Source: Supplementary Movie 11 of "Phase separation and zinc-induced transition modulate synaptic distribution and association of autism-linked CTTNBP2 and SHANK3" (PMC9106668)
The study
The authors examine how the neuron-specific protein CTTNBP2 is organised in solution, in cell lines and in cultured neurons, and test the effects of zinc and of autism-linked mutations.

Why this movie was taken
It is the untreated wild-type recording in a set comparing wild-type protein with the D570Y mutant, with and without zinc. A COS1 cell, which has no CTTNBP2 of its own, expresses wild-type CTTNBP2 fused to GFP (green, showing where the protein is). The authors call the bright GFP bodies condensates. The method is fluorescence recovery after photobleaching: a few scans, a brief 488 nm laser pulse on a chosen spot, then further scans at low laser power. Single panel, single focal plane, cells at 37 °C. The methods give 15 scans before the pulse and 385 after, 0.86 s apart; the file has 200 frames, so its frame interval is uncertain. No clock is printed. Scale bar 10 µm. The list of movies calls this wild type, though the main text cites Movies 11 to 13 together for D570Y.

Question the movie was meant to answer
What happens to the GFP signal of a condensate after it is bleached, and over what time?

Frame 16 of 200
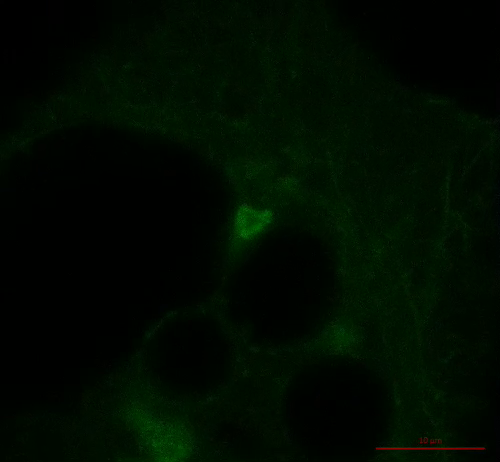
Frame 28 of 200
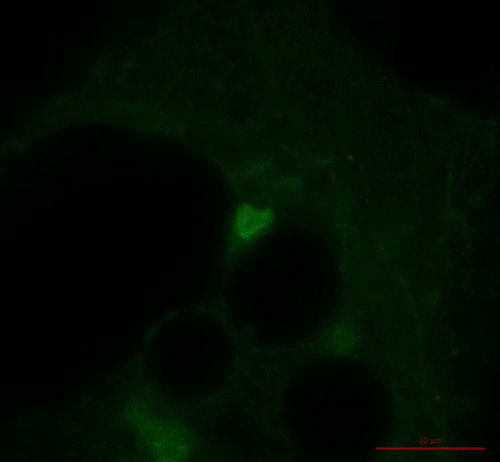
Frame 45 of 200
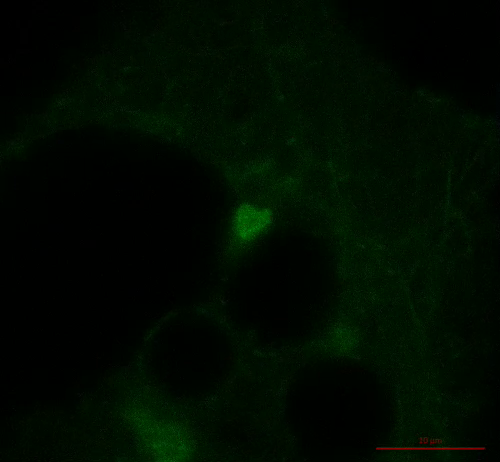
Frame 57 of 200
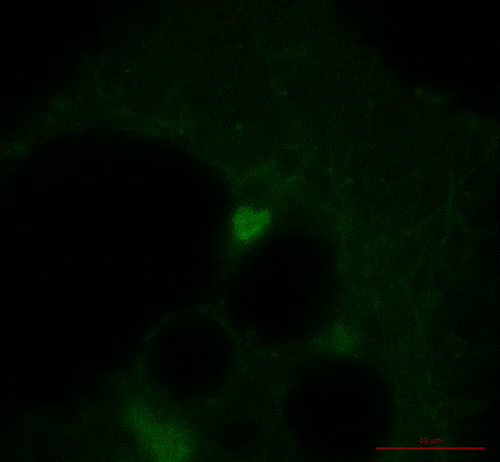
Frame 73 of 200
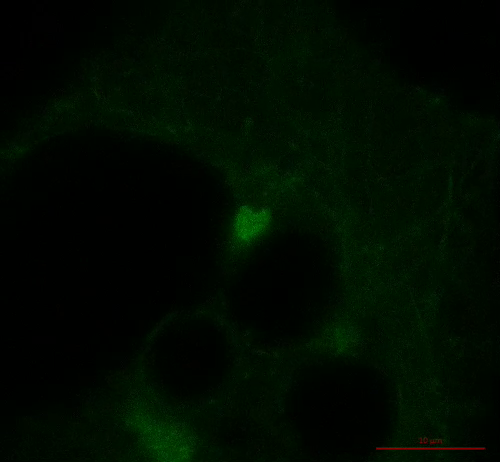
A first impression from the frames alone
The plateau may mark a nearly closed condensate that mixes fully inside, rather than an immobile fraction. The notes read the shortfall (core at about 72% of its start) as slow or immobile CTTNBP2. The same notes put the whole body at about 74% of its own start from roughly 15 s onward, and the late frames show an even interior with no remnant of the dark core. The core therefore seems to have caught up with the body average. If much CTTNBP2 were fixed in place, the more strongly bleached core should stay darker than the shell relative to its pre-bleach pattern. An alternative fits better: most molecules mix inside the body within about a minute, bleached ones stay in, and exchange with the cytoplasm across the boundary is slow. The pulse removed a large part of the body's fluorescence, so internal mixing alone would give an incomplete plateau. That changes the meaning of 'mobile fraction' here and would affect any comparison with the mutant or with zinc, because the plateau would depend on how much of each condensate was bleached.

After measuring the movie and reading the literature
Bleached condensate core never fully catches up
After a laser darkens the middle of this CTTNBP2 body, the middle brightens again but stays about 10-15% darker than the rest while the whole body regains about half of its lost light, so a sealed droplet that mixes fully does not explain its incomplete recovery.

What cannot be tested here comes first: there are no small, half or whole bleaches of matched bodies, no depth, and no longer recording, so the cause of the shortfall stays open. What can be tested is whether this body behaves like a sealed droplet that mixes fully.

The starting facts are partly right. The pulse dims much of the body, and the core recovers from 0.52 to 0.75, about half of its loss, as the authors report for WT on average.

Full mixing requires the core to match the rim, relative to the pre-bleach pattern. In Movie 11 core/rim flattens near 0.87, below 1 in 7 of 7 usable sectors of pixels that stay inside the body. All 3 WT bodies end below 1: 0.89-0.93 in Movie 14, 0.92-0.94 in Movie 8. None of 7 unbleached bodies does, at 1.00-1.14, though that scatter means Movie 8's small deficit is not secure. The late image looks even because this body began brightest in the middle. This is the refutation the first reader named.

A sealed section should also gain no light. Movies 11 and 14 regain 53% and 52% of what they lost, against 39% and 33% in two zinc bodies whose cores barely recover and which gauge fast effects such as reversible GFP darkening. Movie 8 regains only 29%, so it counts against an open body and is the nearest case to the proposal. Unbleached protein above or below the plane could also supply light.

A 2-D closed, all-mobile model predicts a uniform 0.57 for Movie 11, against 0.68 core and 0.81 rim; exchange plus an immobile pool fits best there, but hardly improves Movies 8, 9 and 12, and some fits failed. Fig. S2d shows an almost wholly bleached condensate refilling.

For Movie 11, a mobile pool plus a slow or bound pool in a body open to its surroundings is the best reading (about 60%, inferred). Slow boundary exchange may still contribute (about 40%), since rims stay flat below their start; an immobile rim pool predicts the same. The principle that fast mixing with slow exchange shapes FRAP, with a half-bleach test for it, is published.

In the 2 zinc bodies the core stays dark relative to the rim (0.61-0.70), so pulse size alone does not account for zinc's effect in them. In the passages and figures opened (Figs 3, S2, S4, S5) the paper does not compare core with rim. Three WT bodies and one per other condition were measured.

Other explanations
1. Sealed, fully mixing body as stated for Movie 11: about 5%. Against: 7 of 7 sectors below 1 at a flat late ratio, and 53% of section light regained. For: rim and body stay below start. Movie 8 (1 of 3 WT) is much nearer to it.
2. Weaker form, internal mixing faster than boundary exchange so pulse size lowers the plateau: about 40% as a contributor (not exclusive). For: local light after the pulse is only 0.69-0.79 of its start; rims stay flat at 0.86-0.90 in Movies 11 and 14; Movie 8. Against: no falling rim in Movies 11 or 14; rim falls late in Movie 8 (0.897 to 0.841) only during a shape change. A rim that was itself bleached makes the test weak; an immobile rim pool predicts the same.
3. Reversible GFP dark state, fast cytosol or blur: about 50% as a contributor to the early rise. For: zinc bodies with nearly frozen cores gain 0.07-0.10 with rim tau about 3 s; GFP switching acts in seconds. Against as full cause: Movies 11 and 14 gain 0.14-0.17 and more slowly. It could explain all of Movie 8's gain (0.06). It does not affect the core/rim result.
4. Refill from unbleached planes of the same body: about 30% as a contributor; untestable in one plane. It would mimic an open body in the light total.
5. Registration or shape change makes the deficit: below 10%. Shape-stable pixels give the same value and nulls err upward at late times; but null scatter reaches 0.14, and the 6-8% deficit of Movie 8 is within it.

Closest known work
Nearest: PMC9758202 (passages opened), MOCHA-FRAP. Slow full-FRAP with fast partial-FRAP means fast internal mixing and slow interface exchange, tested by a dip in the unbleached half. Same concept and same test; differs in protein and in its half-bleach geometry. What is left as new here is only a negative check in CTTNBP2: no dip and a lasting core deficit.
PMC11424094 (passages opened): exchange theory; LAF-1 droplet recovery 4570 s against about 60 s internal mixing. Same concept, different protein.
PMC8580480 (passages opened): spatial FRAP theory that separates internal diffusion from supply at the boundary.
PMC4169462 (passages opened): GFP photoswitching in seconds distorts FRAP; bears on the early rise.
PMC13645380: abstract; opened, no match for my terms.
PMC9106668: source paper. A CTTNBP2 FRAP search found no other such study.

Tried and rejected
Per-frame masks: bias the body mean low; replaced by fixed registered masks. First crop cut off the top of the body. Four-model 2-D fit: kept only for closed against open; some optimisations failed. My first draft said that WT gains more light than zinc bodies and that Movie 14 still creeps upward; the first holds in 2 of 3 WT, and Movie 14's core/rim is flat over its last 100 frames (slope -0.006). Plateau against bleached share across movies: not attempted, too few bodies in differing conditions.

